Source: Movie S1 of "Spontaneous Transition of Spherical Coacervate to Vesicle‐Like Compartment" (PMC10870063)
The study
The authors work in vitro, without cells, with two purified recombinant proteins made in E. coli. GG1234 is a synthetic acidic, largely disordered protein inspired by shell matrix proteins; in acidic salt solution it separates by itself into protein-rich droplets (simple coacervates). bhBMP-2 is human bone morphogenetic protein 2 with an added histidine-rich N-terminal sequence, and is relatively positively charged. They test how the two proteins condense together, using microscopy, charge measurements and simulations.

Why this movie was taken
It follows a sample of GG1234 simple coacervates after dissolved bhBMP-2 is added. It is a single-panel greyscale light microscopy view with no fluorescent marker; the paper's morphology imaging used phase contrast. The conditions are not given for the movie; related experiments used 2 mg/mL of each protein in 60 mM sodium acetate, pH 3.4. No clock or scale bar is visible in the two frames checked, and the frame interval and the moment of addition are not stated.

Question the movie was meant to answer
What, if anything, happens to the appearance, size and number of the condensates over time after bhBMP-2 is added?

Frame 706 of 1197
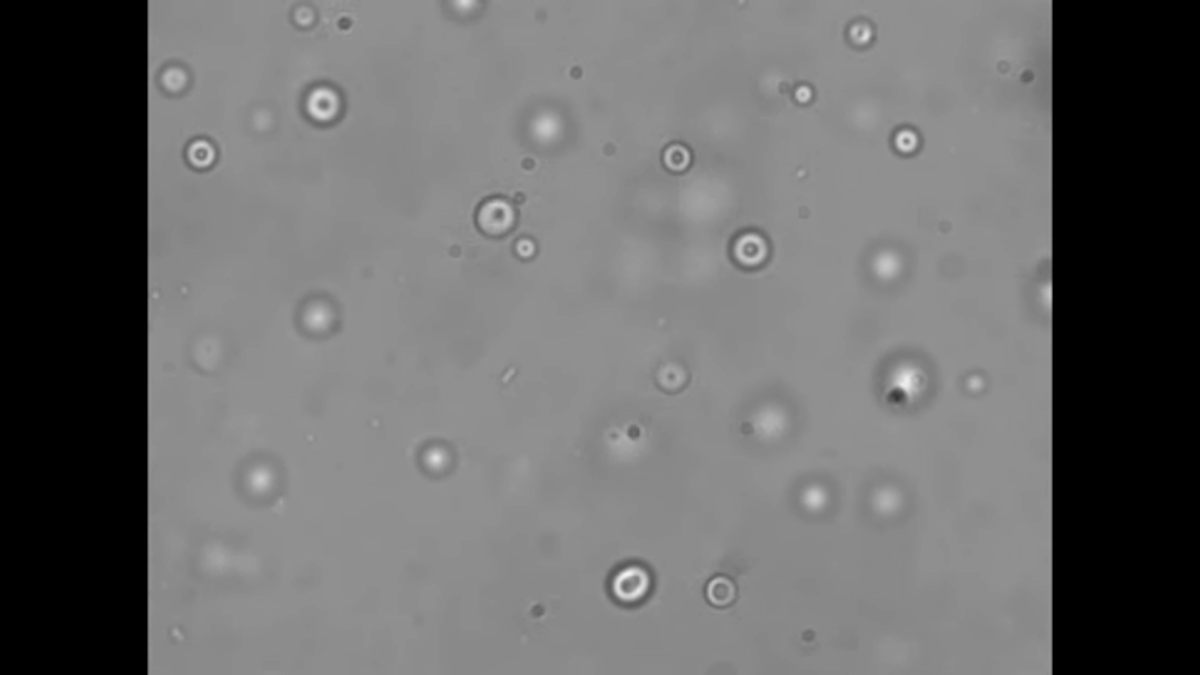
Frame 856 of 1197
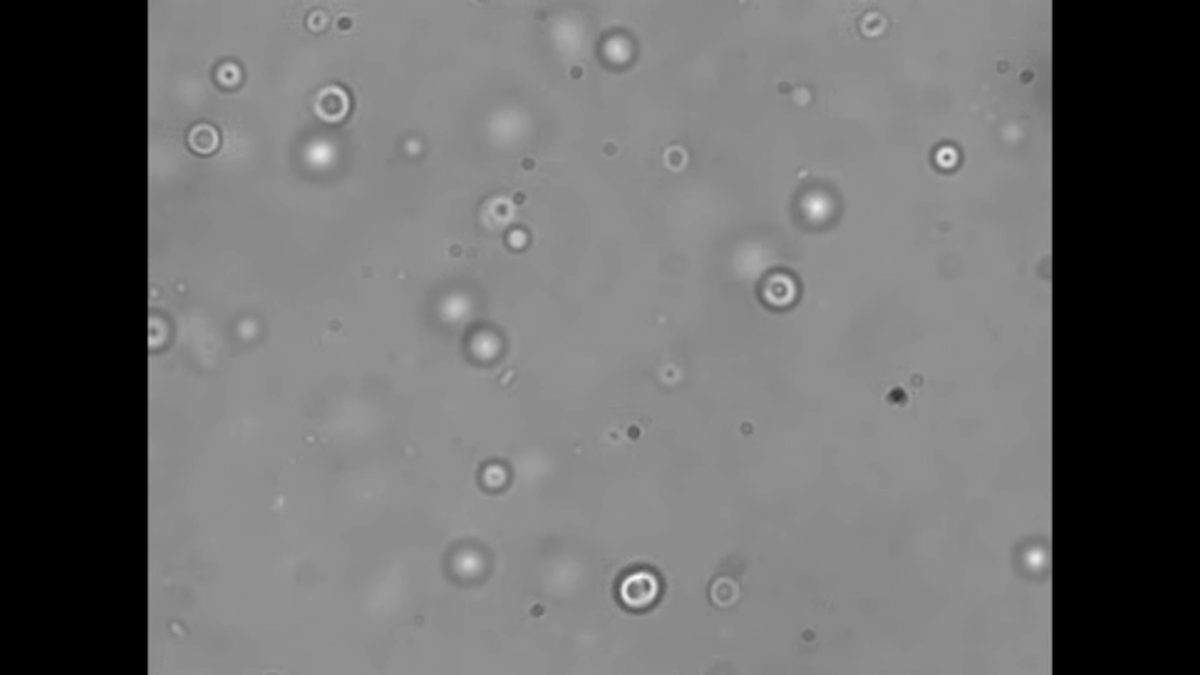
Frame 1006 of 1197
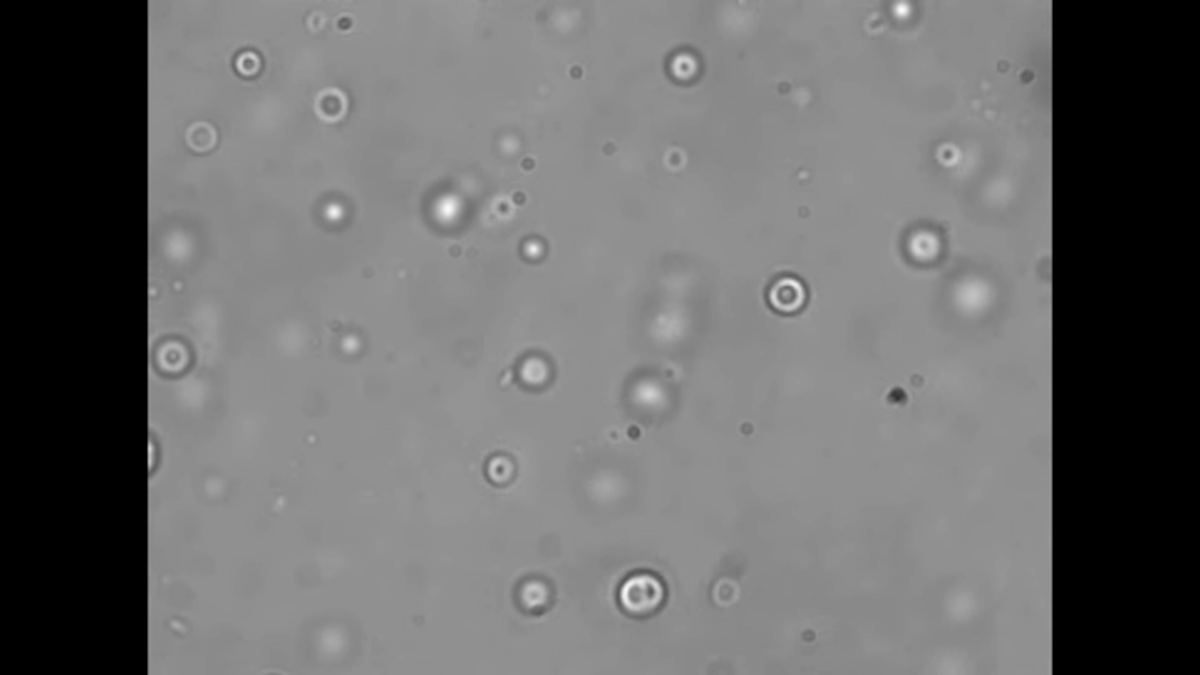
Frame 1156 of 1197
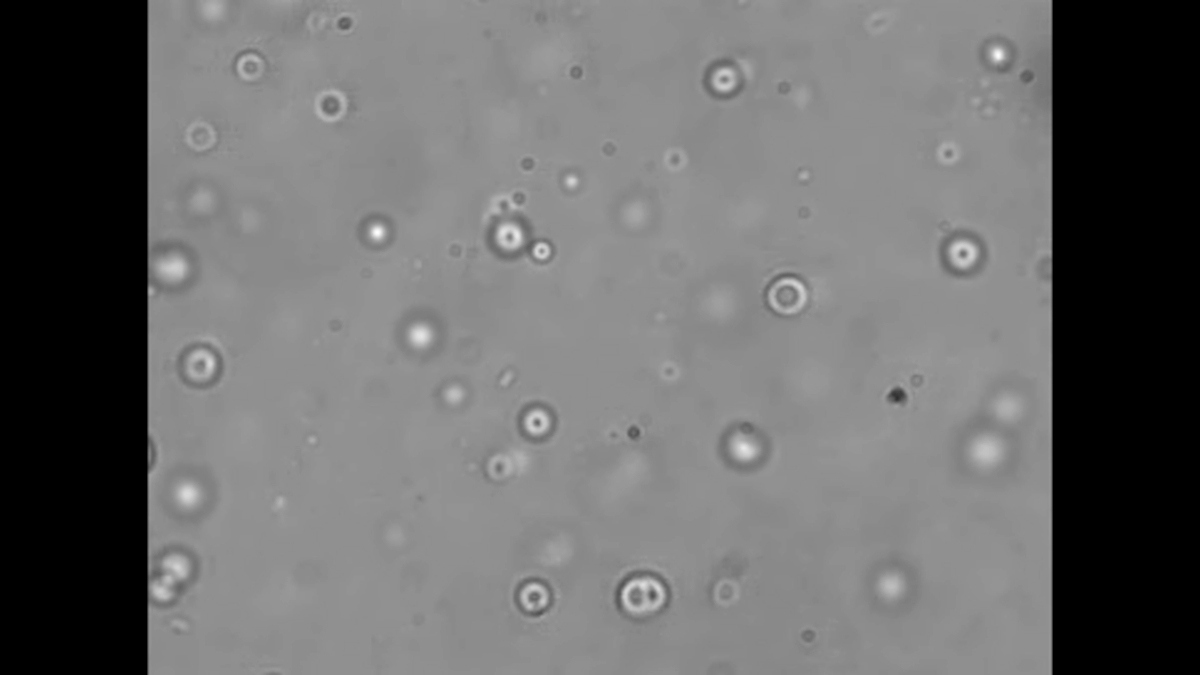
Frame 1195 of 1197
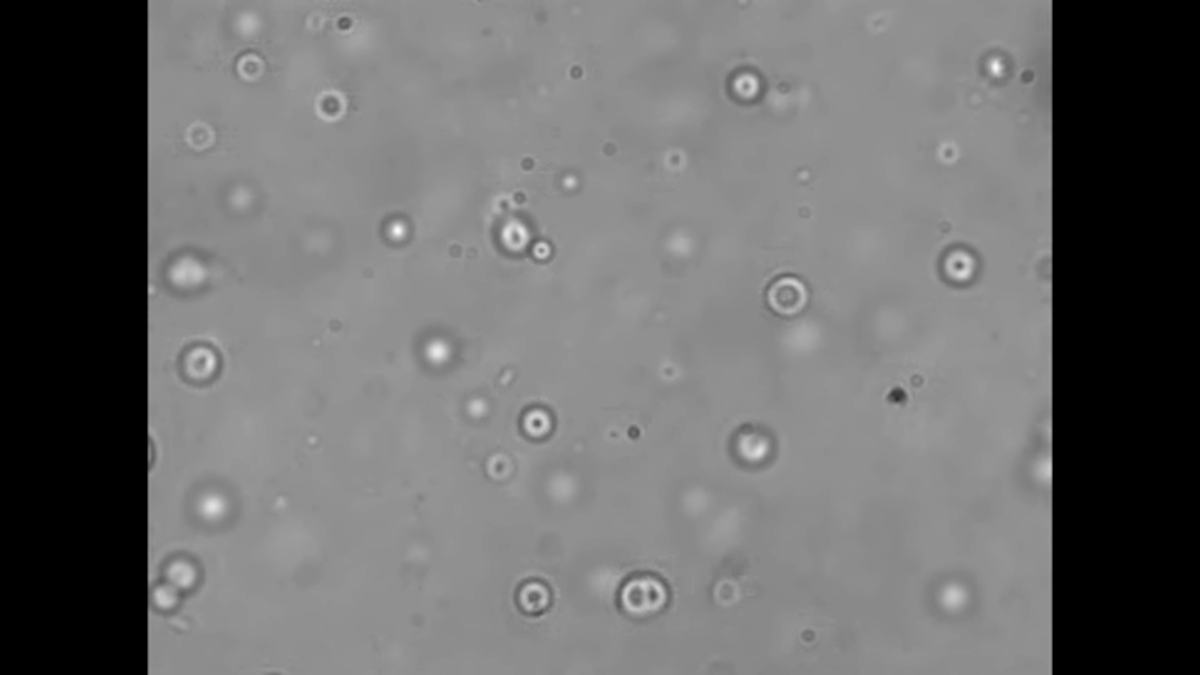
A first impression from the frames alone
Condensates already at rest develop or widen a dark core. Seen: the lower-left-of-center droplet has a bright center around frames 819-856 and a core darker than the solution by about 922-956, while moving very little. The ringed droplet right of center widens its core while stopped (frames 856-1156). Inference: dilute liquid collects inside a protein-rich shell. Positively charged bhBMP-2 may bind at the rim and pull GG1234 outward, or water may be drawn inward. This is the best evidence against the hollow look being only droplets sinking into focus, although a small last descent or focus drift remains possible. bhBMP-2 is not labelled.

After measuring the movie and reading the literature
Resting droplets' dark cores partly reflect focus
Two protein droplets that have nearly stopped on the glass do come to show a dark or widening centre, but another droplet in the same movie loses and regains its dark centre twice at unchanged size, so these two cases do not prove hollowing at rest; the hollowing itself is already the paper's main result.

No z-series, buffer-only movie or labelled time-lapse exists for this movie, so the cause of any dark core cannot be settled here. When bhBMP-2 is added to GG1234 droplets, the paper says they turn from spheres into hollow, vesicle-like condensates. The first reader picked two droplets that seemed to hollow while still, as the best evidence against the hollow look being droplets sinking into focus.

The pixels support the appearance but not that argument. Droplet A goes from a bright centre to one far darker than the solution (+52 at frame 805, -52 at 955). But it wandered until about frame 885, and its centre crosses background at about 895. It had also gone from blob to flat disc and back at frames 711-801. Droplet B was already ringed while moving; later its ring widened from 11 to 15 px while its outer edge grew from 16.0 to 18.9 px.

One droplet of 28 measured gives a clear in-movie focus test. Droplet #32 has a dark core, loses it, regains it, loses it and regains it, at nearly constant size. Its last return happens largely while it is laterally still, as in A. So lateral rest does not guarantee axial rest, and a late-appearing core may have existed before. That height is what changes is inferred. Against this reading, #32's core is deepest the last time, so growth may be added. First crossings below background came at lateral speeds of 0.10 px/frame or more in 12 of 14 tracks.

Hollowness is not thereby an illusion. The interior falls below background in 0 of 7 droplets first ringed before frame 330 and 15 of 21 later ones. With size matched to 17-20 px this rests on 4 versus 9 droplets (p=0.034), and size correlates more strongly than time, so the movie alone is suggestive. The labelled confocal and tomography carry the claim. None of the 7 early droplets was seen to core later, which speaks against hollowing on the glass, though they faded.

B is ambiguous: two plain early droplets also shift ring and edge outward on landing.

The paper already cites this movie for a core within 20 s that widens while the shell thins, and shows it in Fig 3f,g and growth in Fig S5. Related vacuoles or hollow condensates are in print. What remains is a caution about focus; the mechanism (bhBMP-2 pulling outward, or water entry) is untested. The only other movie opened is a simulation. Low interest.

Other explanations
1. Core forms at rest (first reader). For: lateral rest from about f890; bright glass marks and three neighbours stable; #32's last core is its deepest. Against: #32's reversals; A wandering to f885; and none of the 7 early droplets that ringed before f330 was seen to go below background later, although several stayed on the glass for 100-400 frames, fading. About 20% for A.

2. Pure optics of uniform droplets. For: the core depends on focus in #32; smaller droplets look darker-cored; 4 of 7 early droplets show a mild dip. Against: 0 of 7 early versus 15 of 21 later below background; labelled images in the paper. About 8%.

3. Whole-field focus drift. For: dark specks sharpen monotonically over the movie. Against: stable bright marks and neighbours in the window. About 10% as main cause.

4. Wetting or flattening after landing. For: early discs spread and fade (#8); A and B edges grow 18-20% as A fades; plain droplets E1 and E3 also move ring (8 to 14, 8 to 16) and edge (15.4 to 17.0, 17.3 to 20.8) outward. About 45% as a substantial part of B's widening.

5. bhBMP-2 pulling GG1234 outward, or osmotic water entry: untestable without labels.

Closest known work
Nearest: PMC10870063 (source; passages and figures read). Same system, movie and claim, with labelled images. Nothing biological is left as new; what is added is only a caution that core onset in this movie depends on focus.
PMC10275875 (passages read): DNA droplets on glass grow vacuoles whose radius rises linearly, with the droplet swelling. Same: growing dilute inclusion. Differs: enzyme-driven, fluorescent.
PMC9908939 (passages read): dilute droplets nucleate inside condensates after composition change with slow response, depending on size. Same kind of structure; different molecules.
PMC8894376 (passages read): RNA turns prion/alpha-synuclein droplets into vesicle-like hollow condensates. Same kind of trigger; different proteins.
PMC9306657 (abstract only): alginate/silk coacervates reversibly inflate into vesicles.

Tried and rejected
A check ran out of memory; replaced by a check. A check interior values (near -140) were an empty-bin error; replaced by a check. Some a check fits locked onto the wrong object (B at f801-829, smallR at f801 and f997, smallcore at f997). E1 after about f285 and E3 near f355 jump to overlapping droplets. My first draft said #32's core opened and closed three times and that almost all late droplets had a core: recounted in a check as lost and regained twice, and 15 of 21 below background (20 of 21 with a dip >20). Late droplets not below background: #11, #18, #24, #33, #51, #61. A swap of droplets in #32 was rejected on near-continuous crops and constant size. Halo strength was dropped as a height gauge because it stays near -30 while #32's centre swings by over 100.

